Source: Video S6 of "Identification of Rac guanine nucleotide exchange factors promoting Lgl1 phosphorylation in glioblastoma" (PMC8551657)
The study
The authors use CRISPR/Cas9 to knock out PREX1, a Rac guanine nucleotide exchange factor that responds to PI 3-kinase signalling, in glioblastoma cells isolated from patients. They then examine phosphorylation of the polarity protein Lgl1, cell shape, motility and differentiation state.

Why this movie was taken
It is part of the description of the knockout cells. It shows clone 4, a PREX1-null clone of the patient-derived human line PriGO8A; a companion movie shows the parental cells. The cells were transduced with lentivirus expressing eGFP-tagged Lifeact (green), which labels filamentous actin in living cells. They grow as a monolayer on laminin-coated dishes and are kept at 37 °C and 5% CO2 during imaging. Single panel, wide-field view. No clock is printed, and the frame interval and duration for the Lifeact movies are not clearly stated. A white scale bar is drawn without a printed length; its value is not certain.

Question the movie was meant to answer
What do the actin-labelled cell shape and protrusions look like in cells lacking PREX1, and how do they change over time?

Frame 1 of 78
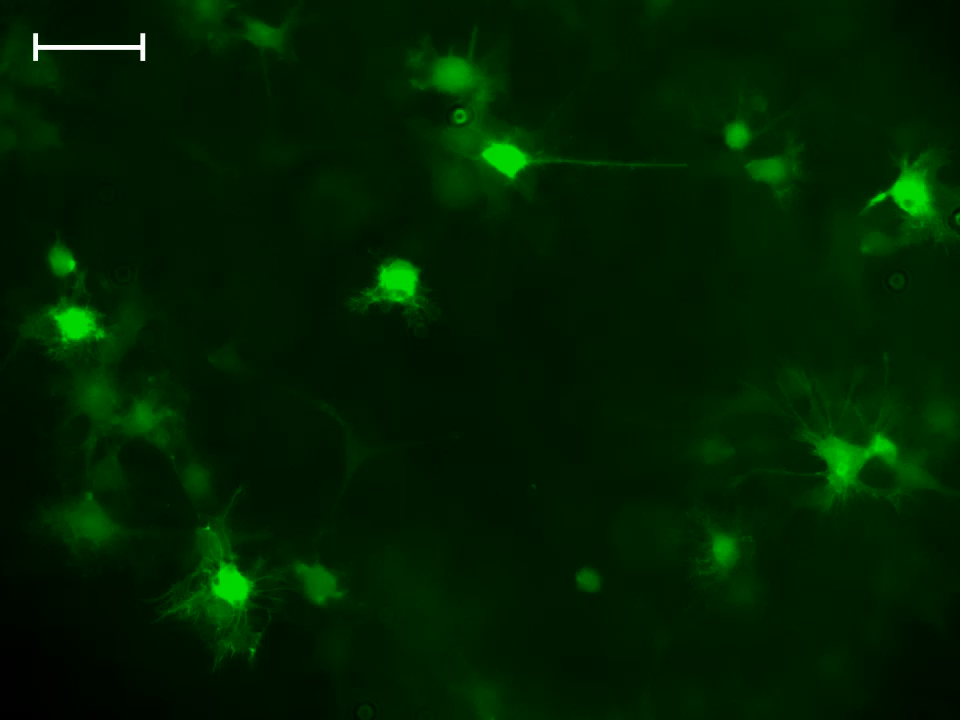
These PREX1-null glioblastoma cells are holding onto laminin with many thin, actin-containing extensions, and few show a single broad leading edge. In other work, PREX1 is activated synergistically by PIP3 and Gβγ and promotes Rac activity and motility in glioblastoma cells (PMC5352422). Rac, through WAVE and Arp2/3, builds the branched actin that pushes out lamellipodia. PREX1 also promotes atypical PKC activity (PMC5352422), and atypical PKC phosphorylates and inactivates Lgl1 in glioblastoma (PMC3787156), a possible route from PI 3-kinase to polarity. The movie asks what protrusions remain without this exchange factor; other Rac GEFs, Cdc42 and formins could still supply some.

Lifeact-eGFP reports F-actin, but the glowing cell bodies probably also reflect cell thickness and unbound probe, and the large differences between cells probably reflect transduction level.

Shapes are mixed. Several cells radiate fine, partly branched processes around much of their perimeter, as in the lower-left cell of the close-up. The cell above it carries a ragged fringe mainly on one side, so some asymmetry survives. Another cell extends one long, straight process, a faint neighbour has slender curved arms, and a few cells are round with little visible protrusion. One frame cannot separate growing protrusions from retraction fibres, or show whether any cell is migrating.

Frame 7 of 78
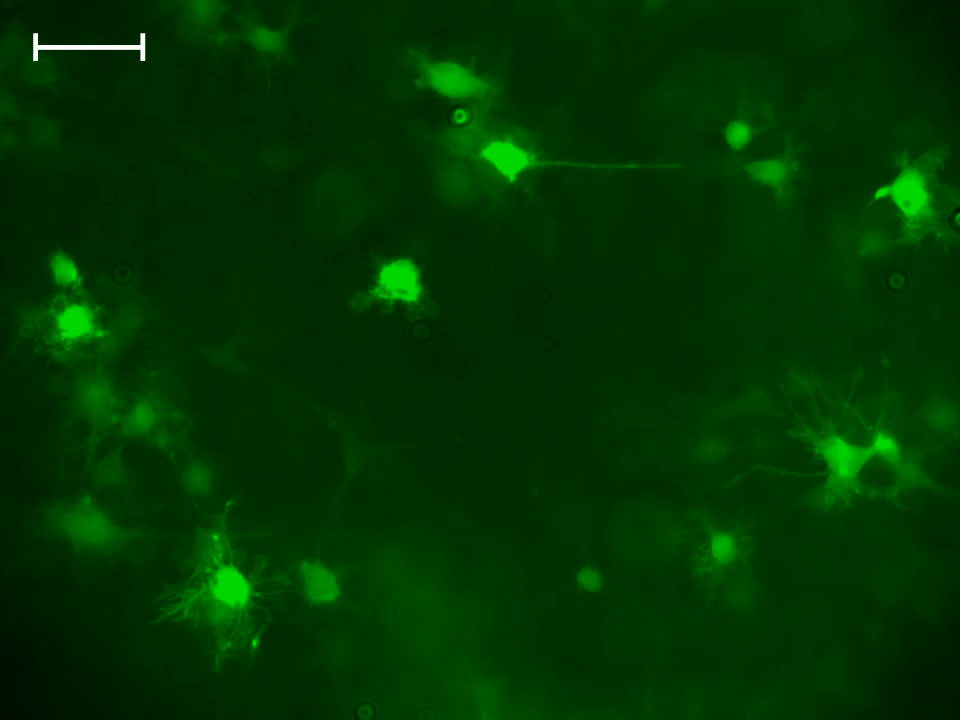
The PREX1-null cells are remodelling their protrusions while most cell bodies stay put, so losing this Rac activator has not frozen their actin. Much of the visible change is withdrawal. The stout process of the far-right cell has shortened toward its body, the one-sided fringe of the central cell has shrunk, and the upper sheet of the lower-left spiky cell has narrowed to a thin strand with Lifeact-rich spots. Its neighbour has lost corner projections and become more compact. Actomyosin contraction with loss of laminin adhesions probably drives this, with bright spots where filaments bundle or bunch up.

Extension continues too: the uppermost central cell has lost its upright spike and stretched into a spindle with short new projections, so other Rac activators or Cdc42 probably still drive assembly. The long straight process and the radiating arms largely persist, suggesting firmer adhesion or microtubule support. Background haze has risen, so brightness alone does not report more F-actin.

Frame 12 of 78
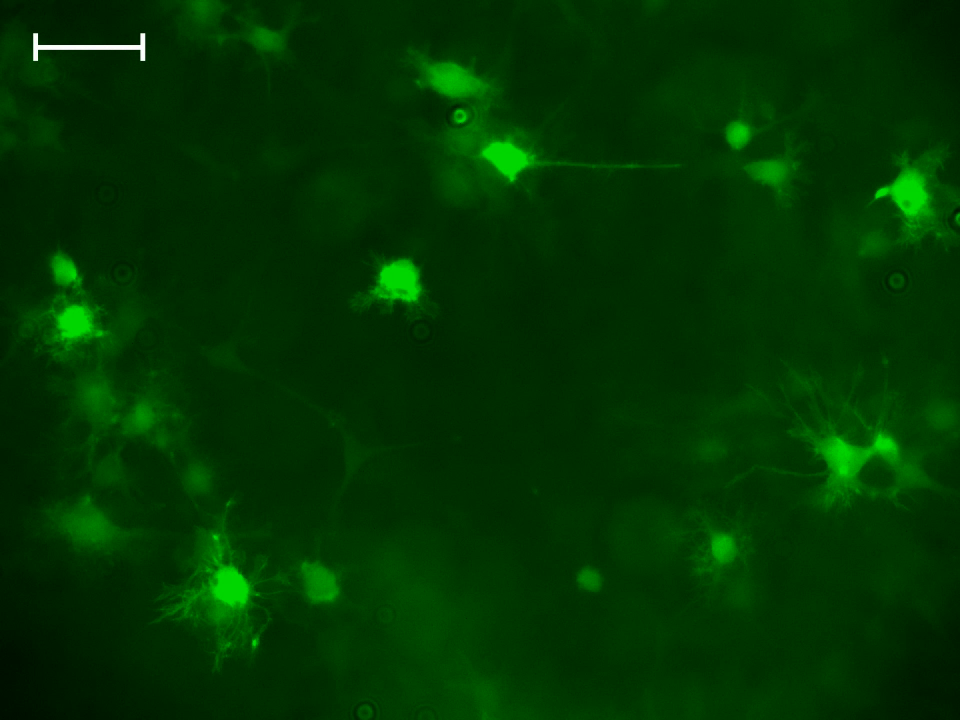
The PREX1-null cells show no biological change here: the long straight process, the lower-left spiky cell's branched processes and Lifeact-rich spots, the central cell's fringe and the far-right cell's shortened process all keep the same form. Because every cell is unchanged at once, down to its finest processes, this is most likely one recorded image held over several movie frames. It therefore cannot show whether protrusion turnover has slowed, and nothing here can be attributed to PREX1 loss.

The held view does show a quieter kind of cell beside the spiky ones. A faint, three-cornered cell draws out slender, smooth arms, one of them ending close to the compact neighbour of the spiky cell, and it carries no fringe of fine spikes. Cells of this clone therefore differ in how they reach across laminin, although the low signal could hide thin sheets or spikes around this cell.

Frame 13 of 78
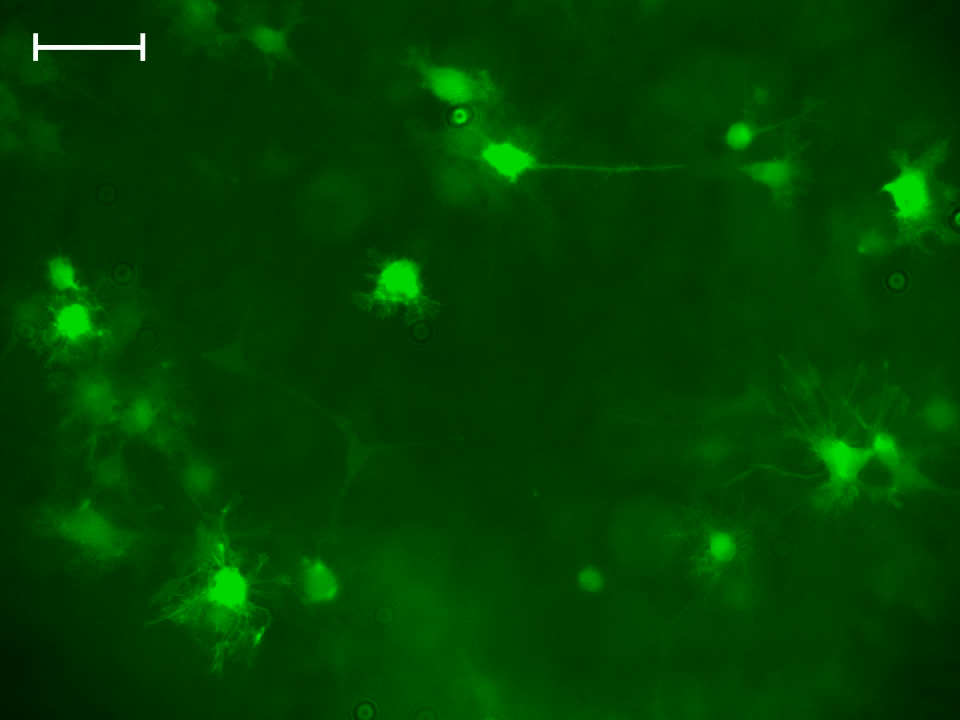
The PREX1-null cells are withdrawing some protrusions and extending others, while their bodies barely move. The far-right cell has pulled its short, stout process almost completely into its body, continuing the earlier retraction. Actomyosin pulling after adhesions release probably drives this.

In the lower-left spiky cell, the Lifeact-rich spot on the upper strand lies closer to a nearly stationary body, having moved inward by roughly a tenth of a scale bar in this step and by a similar distance in the one before. A second spot nearer the strand's tip also shifts inward. Steady movement in one direction fits bundled actin carried by retrograde flow, although shortening of the strand itself could contribute. The cell's lower-left processes reach slightly farther out, and the central cell's fringe is fuller along its lower edge, so local assembly probably continues through other Rac activators, Cdc42 or formins. Clearer image detail may exaggerate these gains. The small round cell near the far-right one keeps a faint upright process and a slanting arm. The long straight process also persists, so individual protrusions appear to be regulated locally, without producing net migration here.

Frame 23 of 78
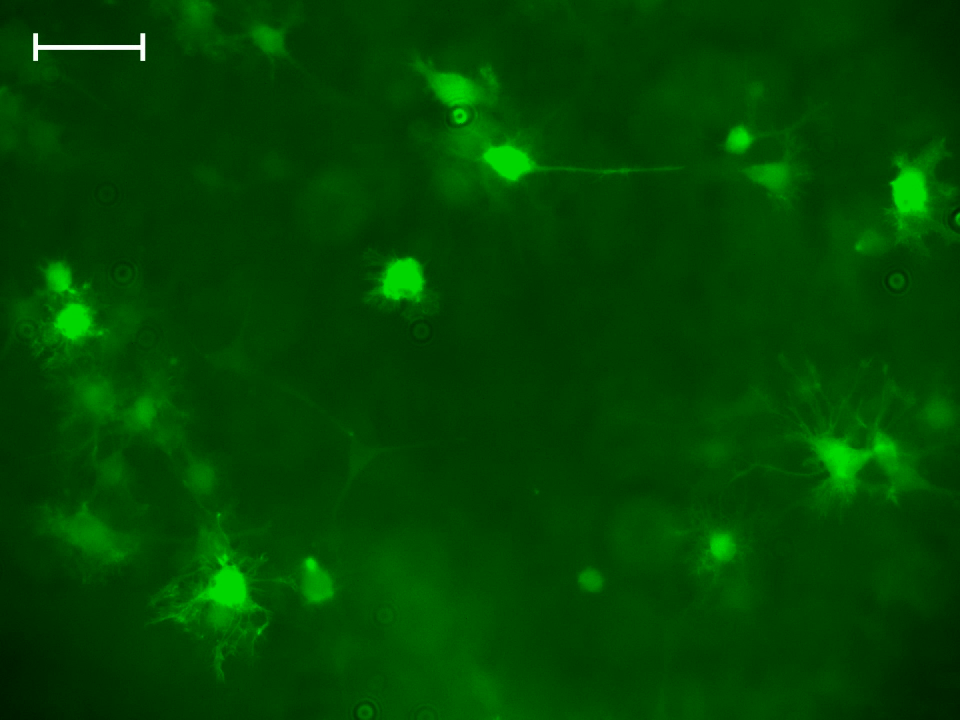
The PREX1-null cells remodel their edges again, and the central cell begins to reorganise its fringe rather than lose it. Its lower-left lobe draws in a little while the lower-right lobe broadens into one fan, so the fringed area stays nearly the same, and spikes now line the flank above the shrinking lobe as the body edges to the opposite side. Contraction near one adhesion and continued assembly near another would give this pattern, though myosin and adhesions are not labelled. The far-right cell finishes absorbing its stout process.

The compact neighbour of the lower-left spiky cell replaces the small projections at its apex with one bright, rounded knob. That probably reflects actin gathering as the projections collapse, but a bleb rebuilding its actin cortex is also possible. The spiky cell's bright upper spot reaches the edge of its body, strengthening the case for inward transport, while its processes rearrange without disappearing. The uppermost cell narrows its protrusions into two separate horn-like projections, so assembly continues. The long straight process still persists, and no cell clearly migrates.

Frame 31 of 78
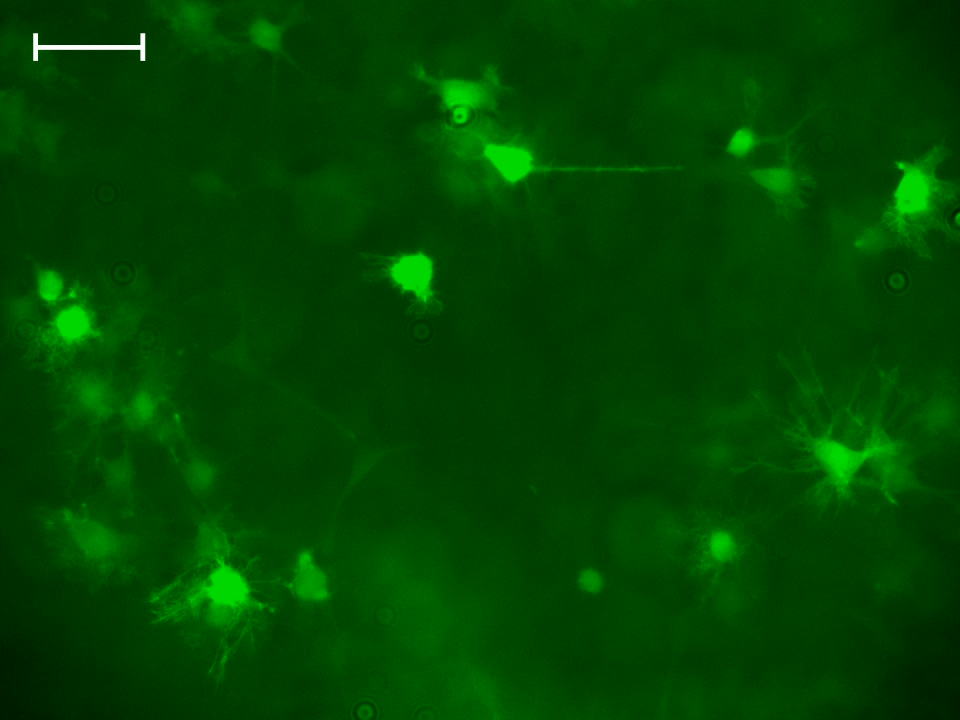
The central PREX1-null cell pulls in much of its lower fringe and shifts away from it. The lower-left lobe is withdrawn, cutting the fringed area below the body by about a third, and one fan remains at the opposite lower corner. The body moves by about a tenth of a scale bar, a small step that continues the direction begun earlier, while the fine spikes on the side it is leaving keep their tips nearly in place. Those spikes are therefore probably partly retraction fibres held on laminin. No broad sheet advances on the side it moves toward, so contraction and release behind the cell may contribute more than a pushing front.

The compact neighbour's apical knob breaks up into short projections, suggesting its actin is being redeployed rather than lost. The spiky cell loses its bright upper tip but keeps a dense spread of processes. The long process straightens without lengthening as its cell body becomes more angular, consistent with tension against an anchored tip. All cells change together at evenly spaced steps, so each recorded image is held for several movie frames and protrusion dynamics may be continuous between them.

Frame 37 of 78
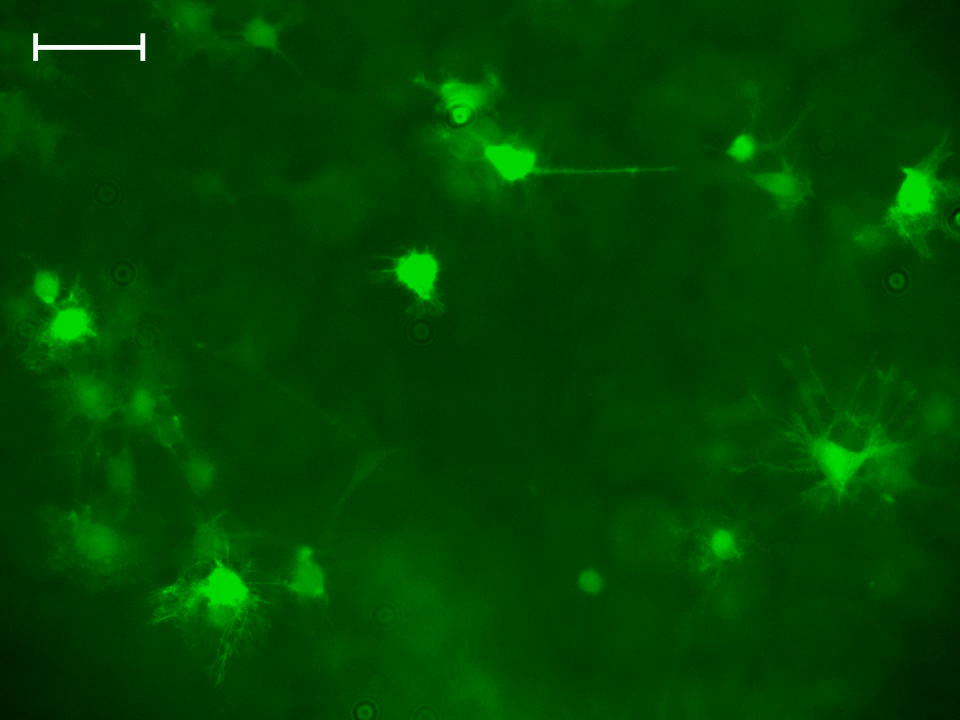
The PREX1-null cells keep exchanging one set of fine protrusions for another, while the central cell takes another small step in the same direction. Its body edges farther from its side spikes, which are now fewer and straighter. That supports their being partly retraction fibres under tension. Its lower corner still tapers into a faint, fringed fan spread on the laminin. Branched actin may persist there through other Rac activators, but the frames cannot identify the nucleator. In fibroblasts lacking Rac, thin veils can also advance between filopodia without true lamellipodia (PMC3817791).

The cell with the long process broadens, and the process keeps nearly its full length. A Lifeact-rich node along the shaft is sharper but stays at about the same place, so it may be bundled actin at a fixed adhesion or kink rather than moving cargo. The compact neighbour's points again give way to a rounded apical knob, so this looks like repeated local reorganisation; blebbing remains possible. The lower-left spiky cell loses short processes on the side facing that neighbour, though a thin strand still spans the gap. The far-right cell's upper projections reach slightly farther. Most cells still show little net movement.

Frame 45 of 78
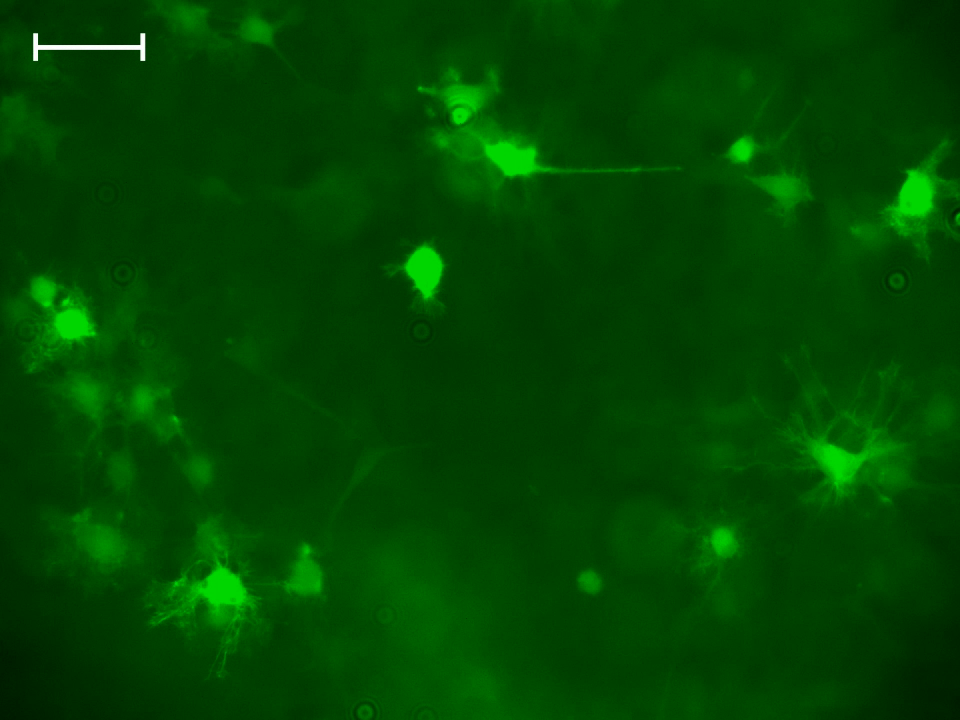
The central PREX1-null cell is contracting into a smooth ovoid and pulling farther from its old side contacts. It has now moved about a quarter of a scale bar from its starting place, roughly two-thirds of its body width, nearly all in one direction, so this is slow translocation and not only a change of shape. Most of its spikes disappear, leaving a short branched remnant on the trailing side and the fan below, now joined by a narrow neck. Cortical actomyosin tension combined with loss of laminin adhesion probably explains this. Rounding before mitosis is possible, but no chromosomes are labelled and part of the cell remains attached.

The uppermost cell thins its existing side arm to a strand with a Lifeact-rich tip and raises a new blunt projection beside it, so local actin assembly probably continues without PREX1. The far-right cell's upper projections gather into a thicker process, perhaps by filament bundling.

The long process keeps its length while its base flares into a cone, and the node on its shaft stays in place. Most other cells still change shape more than position.

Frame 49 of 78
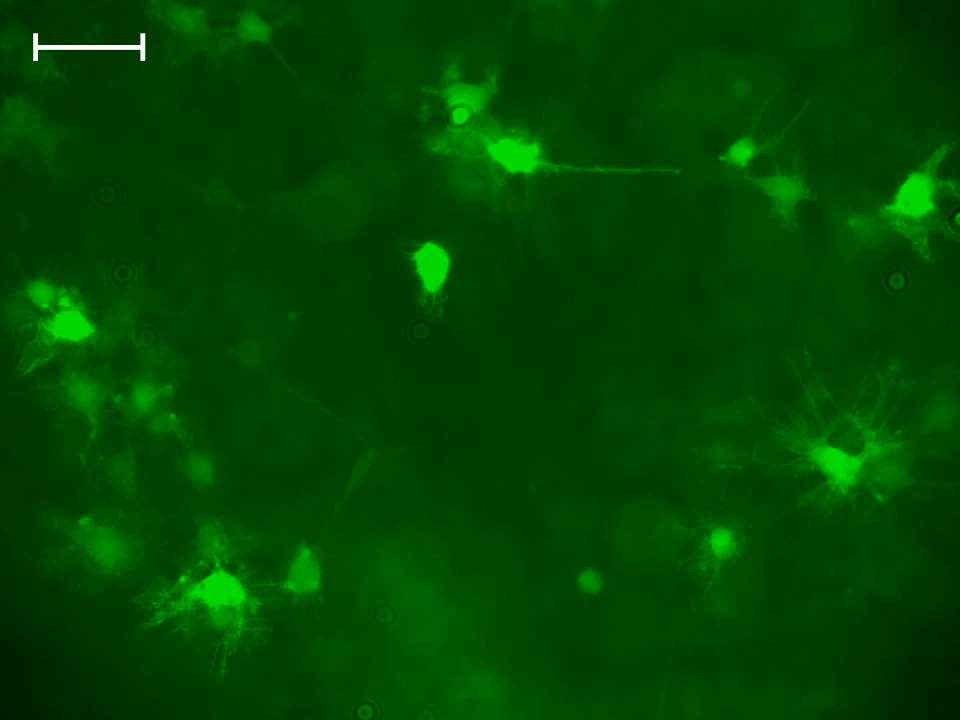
The central PREX1-null cell continues to detach and shift away from its old side contacts. It has lost the branched remnant there, keeping only short spikes on that flank, and the fan below has frayed into strands. The fan may therefore now be mainly a tethered, trailing remnant. At the same time a faint, thin extension begins to spread from the upper corner, back toward the side being left, so the cell is not only withdrawing. Cortical contraction with stepwise loss of laminin adhesions probably explains the movement. The cell remains elongated rather than rounding further, so this step adds no support for mitotic entry.

The cell with the long process edges toward its nearly fixed tip, slightly shortening the shaft, while fine side filaments appear near the base. This fits traction against an anchored end plus new local assembly, although slightly sharper focus may make the filaments clearer. The small round cell near the far-right cell concentrates Lifeact in the short point on one side. The uppermost cell's side arm fades and draws back a little while its newer blunt projection rises. The compact neighbour's knob again tapers to a point. Protrusions are still renewed without PREX1, but individual ones often fail to mature.

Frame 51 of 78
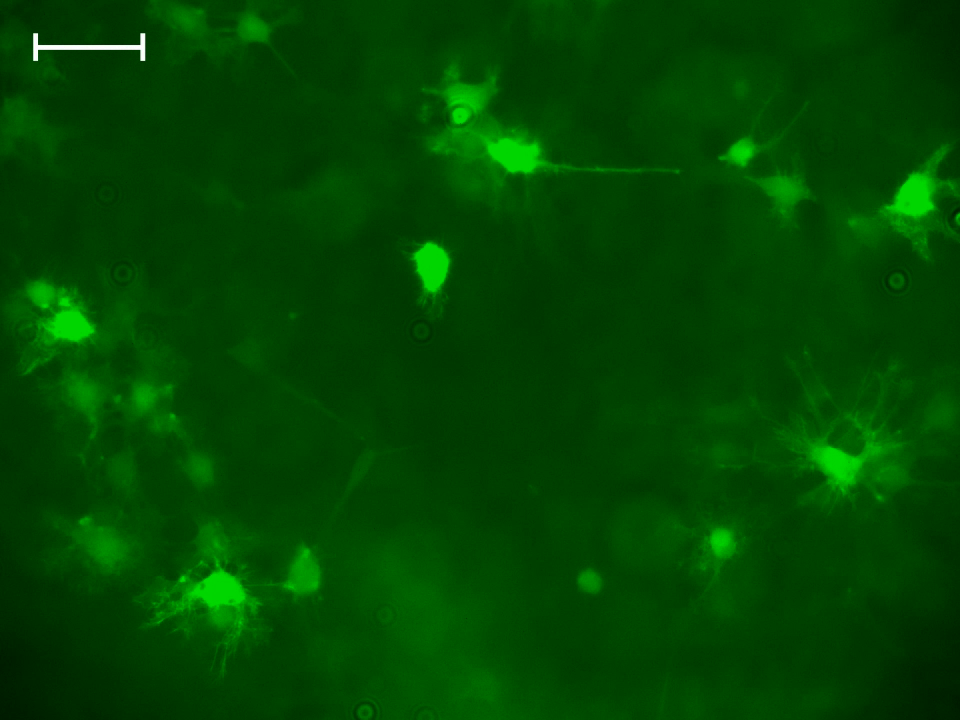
The PREX1-null cells show no measurable change here: the central cell keeps its short flank spikes and the frayed strands below it, the long process keeps its length and the fine filaments at its base, and the compact neighbour stays tapered. Because every cell is unchanged at once, down to its finest processes, this is most likely one recorded image held over several movie frames, as I suggested earlier. It therefore says nothing about whether the central cell's detachment has paused or whether actin turnover has slowed.

The smooth, round cell in the sparse area between the spiky cells still shows no visible protrusions. It may be poorly attached to laminin, rounded for division or dying, and Lifeact alone cannot separate these. It is a reminder that shape varies widely within this one clone, so no single cell's form can be taken as the effect of losing PREX1.

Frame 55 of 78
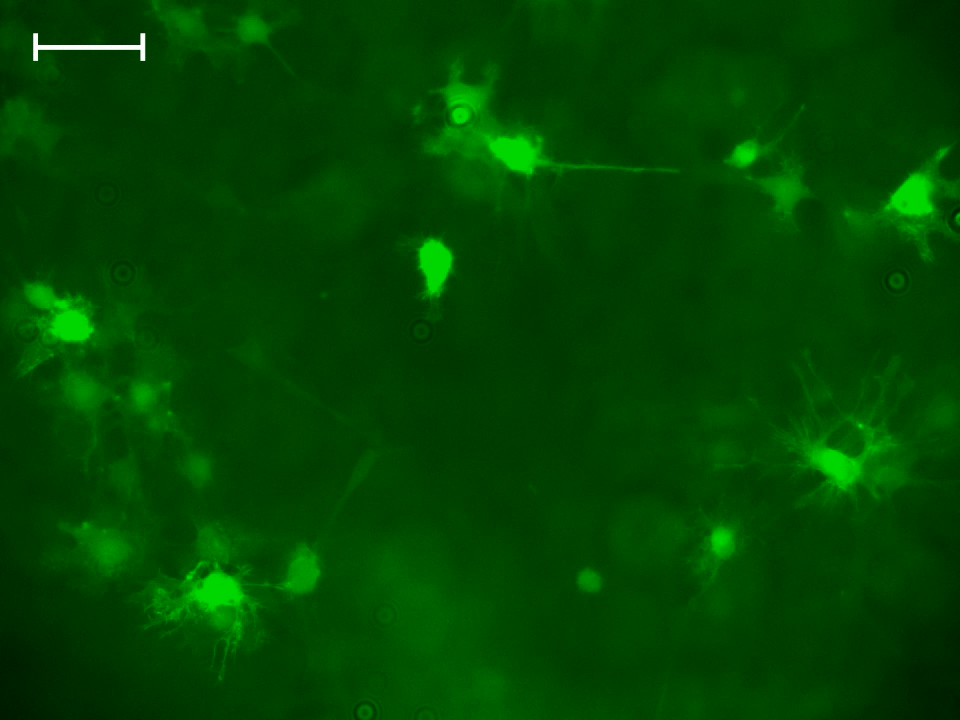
The PREX1-null central cell releases on one part of its edge and spreads on another. Its lower strands draw together into one narrow, ribbon-like tether as the body tapers toward it, which fits a trailing attachment under tension while the cortex contracts. At its upper corner the faint extension grows into a clearer, thin, ribbed sheet reaching back toward the old contacts, roughly doubling the protruded area there. Branched actin made through other Rac activators could build it, and filopodia with thin veils between them, as described in fibroblasts without Rac (PMC3817791), could look similar.

The small cell near the far-right cell blunts and shortens its Lifeact-rich point, and its body moves slightly to the side opposite. One of its two slender arms fades close to background, though a stub and a faint line remain, so loss of focus is as likely as retraction. This fits adhesion release on one side with traction through the arms.

The compact neighbour rounds again as its apical point retracts, another reversal rather than sustained outgrowth. The long process keeps its reach, but the Lifeact-rich spot at its tip has faded while short projections appear around its base. Actin may therefore be reorganising locally without the shaft collapsing, so maintaining a process and extending it appear separable here.

